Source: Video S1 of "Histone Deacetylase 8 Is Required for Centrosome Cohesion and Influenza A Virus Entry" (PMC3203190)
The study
The authors use siRNA to deplete class I histone deacetylases, including HDAC8, in cultured human A549 cells, and test what these enzymes do in influenza A virus entry, endosome behaviour and the organisation of microtubules and centrosomes.

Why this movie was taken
It follows endocytosed material in live cells, without virus. The green signal is Alexa Fluor 647-labelled wheat germ agglutinin (WGA, 5 µg/ml), a lectin that binds sialic acids and glycoproteins on the cell surface and can be taken up into endosomes; green is a display colour. Left panel (All*Neg): cells given a control siRNA. Right panel (siHDAC8): cells depleted of HDAC8. WGA was in the imaging medium and was added at time zero. Images were taken every 15 min for 6 h with a 20× objective on an automated microscope; the printed clock reads hours:minutes. No scale bar is given, and nuclei and cell borders are not separately labelled.

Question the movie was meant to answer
Where does the WGA signal go in the cells over 6 h, and does its distribution or movement differ between control and HDAC8-depleted cells?

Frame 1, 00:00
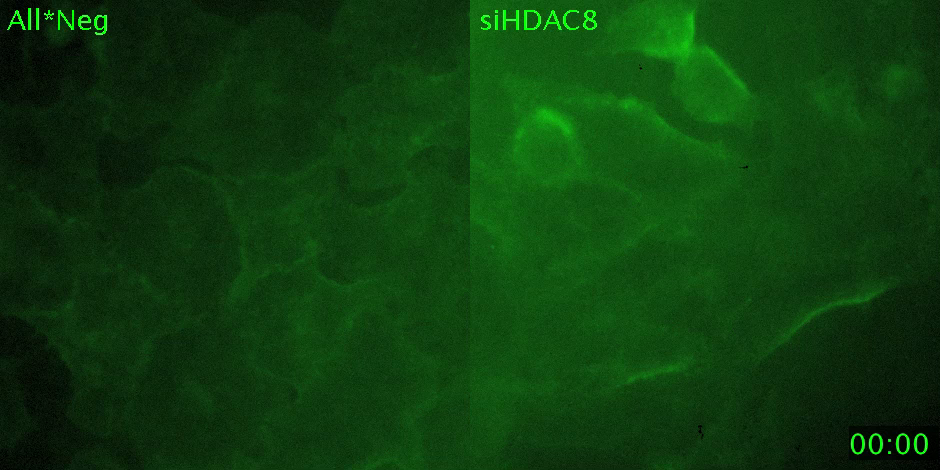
These A549 lung epithelial cells carry a coat of sialylated and GlcNAc-bearing glycoproteins, and WGA binds it, so the lectin first labels the plasma membrane and then reports whatever the cell internalises with it. In cells generally, such cargo enters early endosomes, from which some recycles to the surface. The rest moves on in maturing endosomes that dynein carries along microtubules toward the centrosome, usually beside the nucleus, where late endosomes and lysosomes gather. Influenza virus also binds sialic acid and relies on this endosomal route, so the movie asks whether losing HDAC8 changes how the route is organised, without virus present.

At time zero the lectin is still essentially at the surface. Control cells show only faint WGA along their margins and contacts, where membrane is folded or seen edge-on, and neither population has a clear set of puncta or a perinuclear cluster. HDAC8-depleted cells already label more strongly, with bright free edges and a bright rim around a rounded cell, probably because rounded cells stack more membrane in the light path. The haze is also higher in that panel, so slightly longer lectin exposure or uneven illumination could explain the difference; it is not yet evidence of altered uptake. This is the baseline for later internalisation.

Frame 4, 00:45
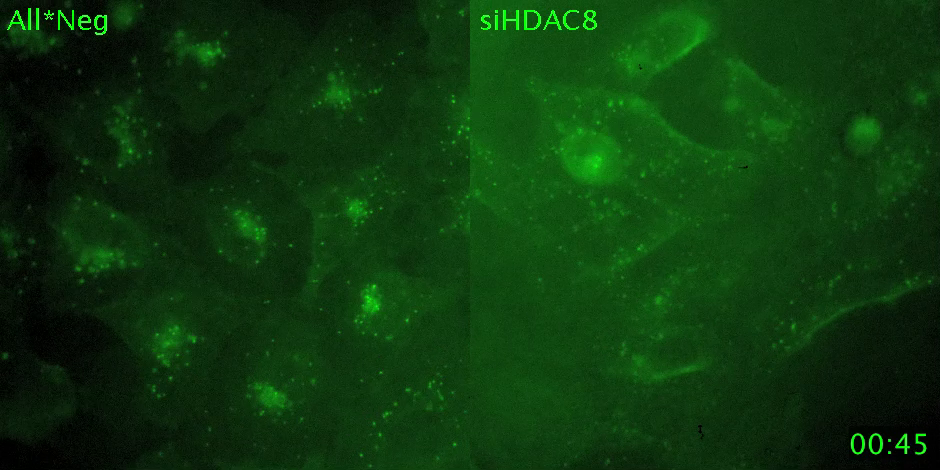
Both populations are now internalising WGA, but only the control cells gather it efficiently at one site. Control cells carry small, loosely grouped puncta by 00:15. These become more numerous and brighter, and by 00:45 most cells hold one compact cluster with a few outlying puncta, while their WGA-labelled margins have faded. In one cell the cluster sits against a dark oval, probably the nucleus. This fits dynein pulling maturing endosomes along microtubules toward the centrosome, though some lectin may also have reached the nearby recycling compartment or Golgi; neither is marked, and 15-min sampling cannot track single vesicles.

HDAC8-depleted cells acquire puncta more slowly, mostly between 00:30 and 00:45, so uptake is not blocked. The puncta stay dispersed and some edges remain bright; a focal bright spot appears mainly in the rounded cell, where depth compresses the signal. Impaired centripetal transport or a disorganised centrosome–microtubule array could explain this, but slower uptake could too, and haze may hide dim puncta.

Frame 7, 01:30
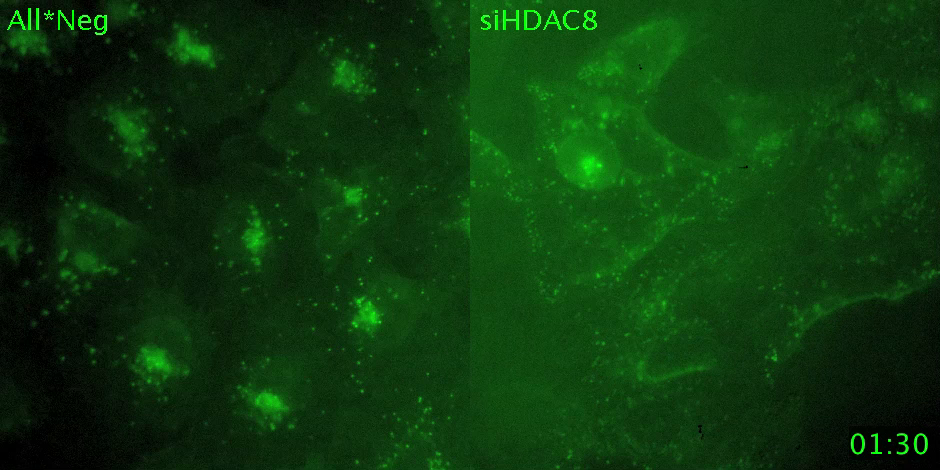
Control cells keep delivering WGA to the same perinuclear site faster than it leaves. Between 00:45 and 01:15 most of their loose clusters fill in to dense, bright masses, then change little by 01:30. In one cell the mass abuts a faint round outline, probably the nucleus. Endosomes held near the centrosome by dynein would produce this, while outlying puncta probably include new arrivals, since lectin remains in the medium. Gathering is not universal: one cell's puncta trail outward from its cluster, and another group stays scattered.

HDAC8-depleted cells also keep internalising: their puncta multiply and the uppermost cell's bright edge fades. Yet by 01:15–01:30 many puncta are spread through the cytoplasm or strung along margins, with only loose local groups outside the rounded cell. Delayed uptake alone therefore explains the difference less well, and weak inward transport, or microtubules lacking one focus, becomes likelier. Neither microtubules nor centrosomes are labelled, so these remain inferences.

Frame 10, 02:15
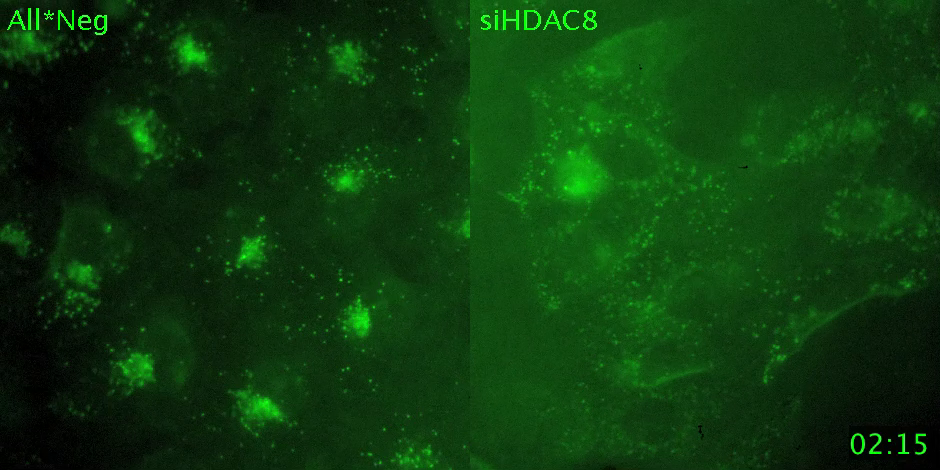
Control cells now hold their WGA-carrying endosomes at a steady perinuclear focus, with local rearrangement rather than net dispersal. The central cell's elongated cluster shortens into a compact mass. Its upper-right neighbour, which had a small core and a separate group nearby at 01:45, has one brighter core ringed by puncta by 02:15. The group I called scattered also draws closer together, so at least part of that exception was slower gathering. Continuing dynein-driven delivery probably balances new uptake and outward movement, although cell movement may also reshape clusters.

HDAC8-depleted cells stop gaining visible puncta: after their earlier rise, the number and brightness stay almost level from 01:30 to 02:15, while control clusters keep brightening. New arrivals are probably offset by fusion, recycling or puncta too dim to see in the haze. The endosomes remain dispersed, and in one cell they surround a dark oval, probably the nucleus, without gathering at one side. Endosomes can therefore lie near the nucleus; a missing or split microtubule focus would explain this, as would weak transport. The rounded cell loses its sharp rim and blurs, so its central signal is poor evidence of clustering.

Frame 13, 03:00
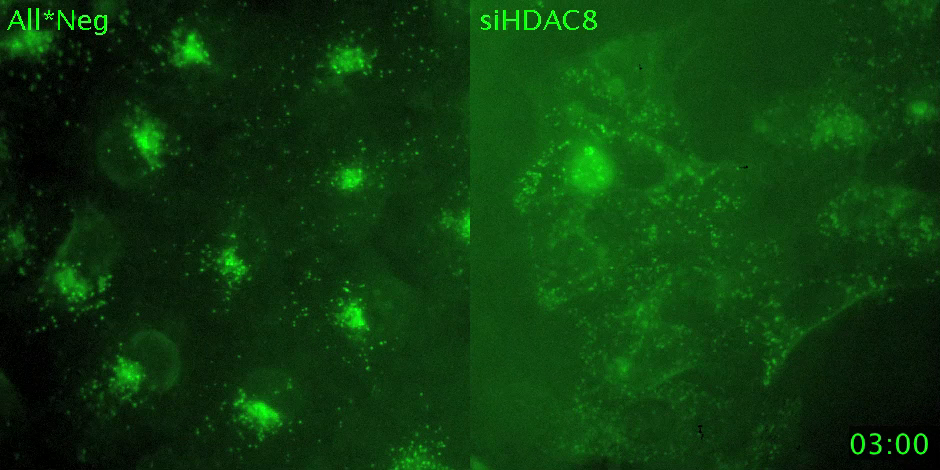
Control cells keep their WGA-carrying endosomes focused while continually rearranging them. The cell whose core and puncta group lay side by side at 02:15 merges them by 02:45, then shows short rows of puncta beside the mass at 03:00, suggesting vesicles aligned on microtubules. The central cell's cluster shifts and loosens slightly without dispersing, so gathering is probably a balance of inward and outward traffic. A round rim beside one cluster sharpens by 03:00, supporting a juxtanuclear position. WGA can bind nuclear-pore glycoproteins, but this may simply be surface membrane over the nucleus, made clearer by better focus.

HDAC8-depleted cells still spread puncta through the cytoplasm, around a dark nuclear oval and near margins, while one labelled edge fades. Three hours of uptake have not produced the control pattern. However, the upper-right cell condenses its elongated group into a broad patch, so some local gathering remains possible. That favours weakened or poorly focused transport over its complete loss.

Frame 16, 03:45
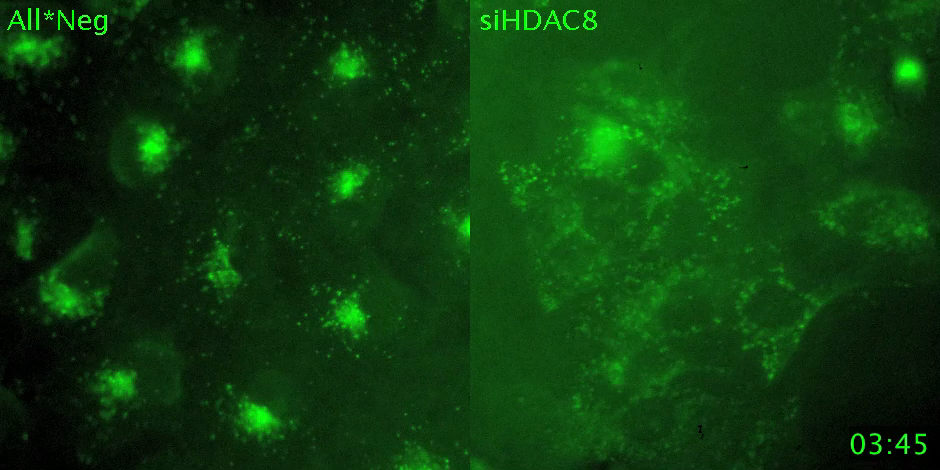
Control cells still hold their WGA-carrying endosomes at one perinuclear site each, but the focus is dynamic. The upper-left cell draws an elongated cluster into a compact mass, whereas the central cell's cluster stretches by 03:30 and is looser by 03:45. Shifting inward and outward traffic could do this, as could a change in cell shape.

HDAC8-depleted cells bring more cargo near the nucleus without gathering it on one side. In the cell by the free margin, puncta come to outline a dark oval, probably the nucleus; the large oval cell at the right keeps separate groups at opposite ends. This suggests that endosomes can move inward but lack a single destination, although flattening or migration could also reposition them. The upper-right patch tightens and brightens further, with no sign yet of rounding, so the defect varies between cells.

In the corner, a bright elongated mass appears by 03:30 where only a small spot and scattered puncta lay at 03:15, and it becomes a compact ball by 03:45. A cell there is probably rounding up, for mitosis or detachment, or a loose rounded cell has moved in, so this is not evidence of restored centrosomal transport.

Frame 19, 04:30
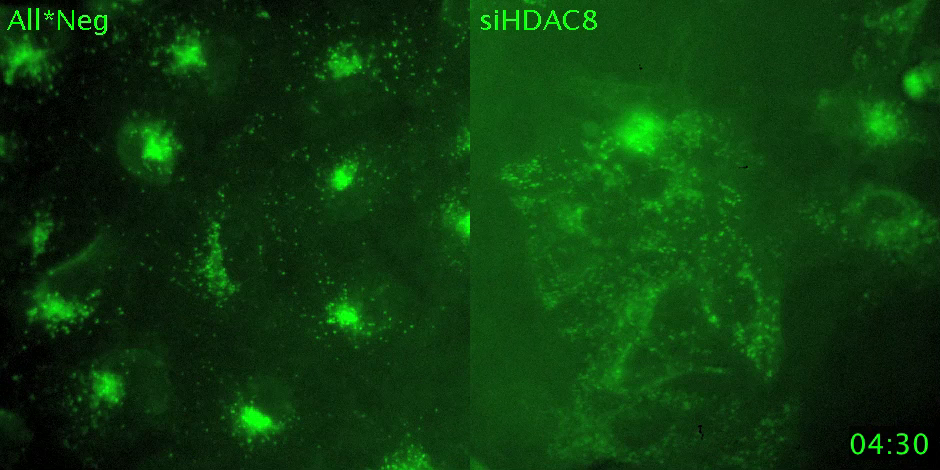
Control cells keep a single perinuclear endosome focus, but how tightly they hold it differs from cell to cell. The central cell stretches its cluster into a column of puncta, and the top-right cell loosens its mass by 04:15 then partly regathers it, whereas two neighbours below it keep theirs compact and brighter. Local shifts between dynein-driven inward and kinesin-driven outward traffic could do this, as could changes in cell shape.

HDAC8-depleted cells mostly rearrange their endosomes without building such a focus. The cell by the free margin withdraws the long edge that lined the open space, leaving a short upright edge by 04:15, and its ring of puncta breaks into flanking strands and a group at its tip. Retraction could carry the endosomes with it, so this is weak evidence for transport. Below the rounded cell, puncta still border a dark oval, probably a nucleus, most evenly at 04:15. Endosomes therefore lie near nuclei without choosing one side, which favours a missing or unstable destination over blocked inward movement. The upper-right cell is the exception: its patch brightens and tightens to nearly the compactness of a control focus. The corner mass stays rounded but becomes lobed, with no visible division.

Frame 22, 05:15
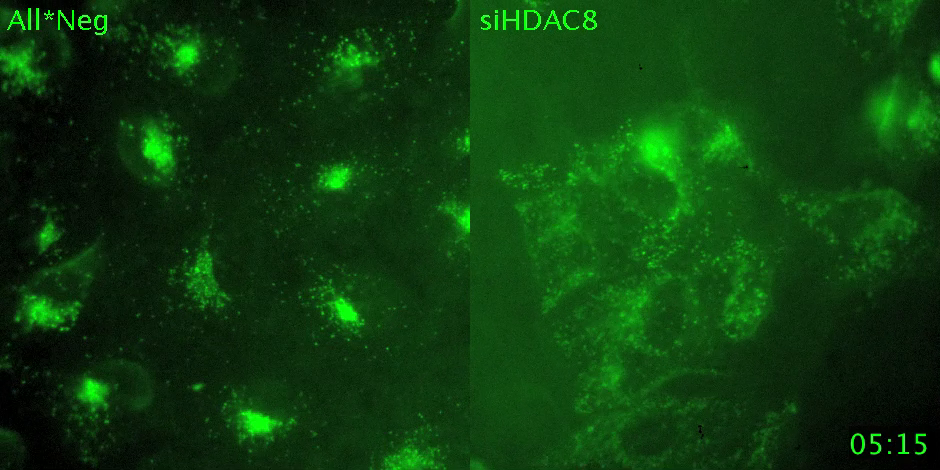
HDAC8-depleted cells now gather endosomes locally in several places, partly as the cells reshape, but most still lack one compact perinuclear focus. Beside the rounded cell, spread puncta condense into a compact patch by 05:00 that sharpens by 05:15. Lower in the colony, a cell with no sign of rounding thickens a patch on one side of its dark nuclear oval; it is far dimmer and about twice as broad as a control focus, as weak or poorly focused dynein transport would leave it. The cell by the free margin withdraws its pointed tip, and its strands shorten into an oval group, so contraction could crowd its vesicles. The large oval cell tapers toward the colony and carries puncta into that extension while others flank its nucleus.

The upper-right cell develops a bright rounded outline at 04:45, then a linear band beside its displaced puncta. This is probably folded or edge-on membrane during rounding or retraction; division is possible but not shown. Its patch had been condensing well before this outline appeared, so rounding need not explain the earlier gathering.

Control cells keep their foci: the central column shortens into a broader group, whereas the top-right cell loosens again.

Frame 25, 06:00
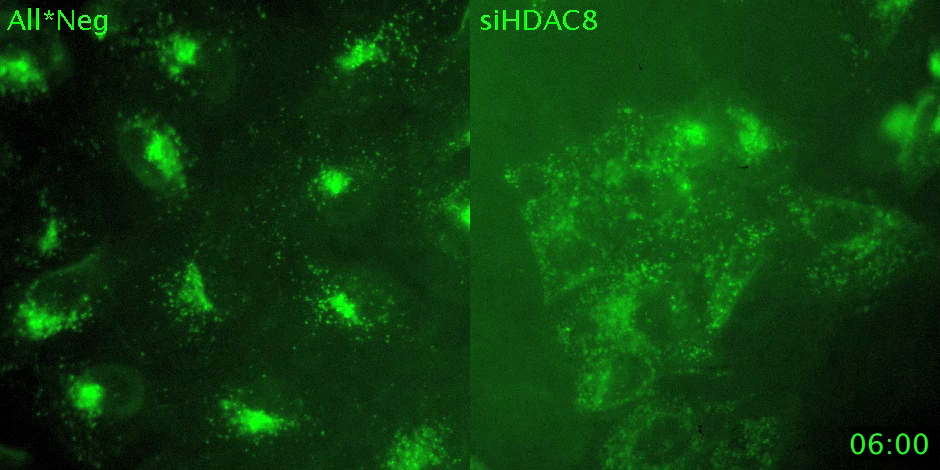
HDAC8-depleted cells end six hours of uptake full of WGA-carrying endosomes, most without a compact perinuclear focus. The rounded cell keeps moving across its neighbours, and its blurred ball resolves by 06:00 into a smaller patch amid scattered puncta as it probably flattens or comes into focus, so blur probably exaggerated its clustering. The cell by the free margin retracts further and reshapes its oval group into a strand along a newly straight edge, while the large oval cell keeps puncta on several sides of its dark nucleus. Local gathering is not abolished: the patch beside the rounded cell persists, and the lower cell's broad patch beside its nucleus brightens. At the upper right, the puncta and the banded mass drift toward the field edge, so whether that cell divided stays unknown.

Control cells keep their foci: the top-right cell regathers its mass, the central group briefly forms a denser core at 05:45 but stays loose, and the cell to its right loosens slightly. Together this favours continued uptake with poorly focused inward transport, which a split or disorganised centrosome–microtubule array could cause. Weaker dynein activity or altered cell shape could contribute; with neither structure labelled and one field per condition, the movie cannot decide.

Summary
A549 cells bind WGA on surface glycoproteins and internalise it into endosomes. In cells generally, dynein carries maturing endosomes along microtubules toward the centrosome beside the nucleus. At 00:00 both populations carried mainly surface label. By 00:45 most control cells had gathered puncta into one compact cluster, and by 01:30 most clusters were dense. They kept these juxtanuclear foci to 06:00, brightening and reshaping them, probably through a shifting balance of inward and outward traffic.

HDAC8-depleted cells also internalised WGA: puncta appeared mostly between 00:30 and 00:45 and by 01:30 were about as numerous as in the control field. Their number then changed little to 02:15. Through 06:00 most of these endosomes stayed spread through the cytoplasm, along margins or around dark nuclear ovals. Some cells formed local patches, some while rounding or retracting but others without, so gathering was weakened and variable rather than abolished. Continued uptake without a compact common destination suggests poorly focused transport, perhaps from a split or disorganised centrosome–microtubule array, but the movie labels neither structure.

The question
In control cells, WGA moves from the surface into puncta that collect at one perinuclear site per cell. In HDAC8-depleted cells it enters puncta that remain largely dispersed. The movie answers the distribution question clearly for these two fields: compare 00:45 and 01:30 for the divergence, and 03:00, 04:30 and 06:00 for its persistence. The late local patches are the exceptions. It answers the movement question only partly. Net gathering is weaker after depletion, but 15-min sampling cannot follow single vesicles, measure speed or separate inward from outward runs. Higher haze, rounded cells, single fields and unmarked compartments prevent a firm account of uptake rate or mechanism; in fibroblasts, WGA taken up from the surface also reaches recycling endosomes and the trans-Golgi (PMC11430300).

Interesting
Control foci travel and reshape without being lost. Several cells on the left of the control field move their foci by more than a nuclear diameter between 01:30 and 06:00, and the central cell stretches its cluster into a column at 04:30 that becomes a shorter, broader group by 05:15. The focus may be continuously maintained by opposing motors. I am confident of the change, less of its cause; fast imaging with labelled tubulin and centrosomes, plus acute dynein inhibition, would test it.

HDAC8-depleted cells round and retract far more than the control cells: one withdraws its free edge steadily from about 03:00 to 06:00, and a rounded cell moves across its neighbours. This could reflect altered adhesion or cytoskeleton, or simply stress or a sparser field. Confidence is low; tracking many fields with a membrane marker, viability dye and siRNA-resistant HDAC8 would help.

Round outlines lie beside the lower-left and upper-left control clusters from about 01:30 to 06:00 and move with them. They could be surface membrane over the nucleus or, less likely, WGA that reached the cytosol and bound nuclear-pore glycoproteins. I am unsure; confocal imaging with a nuclear-envelope marker and a competing-sugar wash to strip surface lectin would distinguish them.

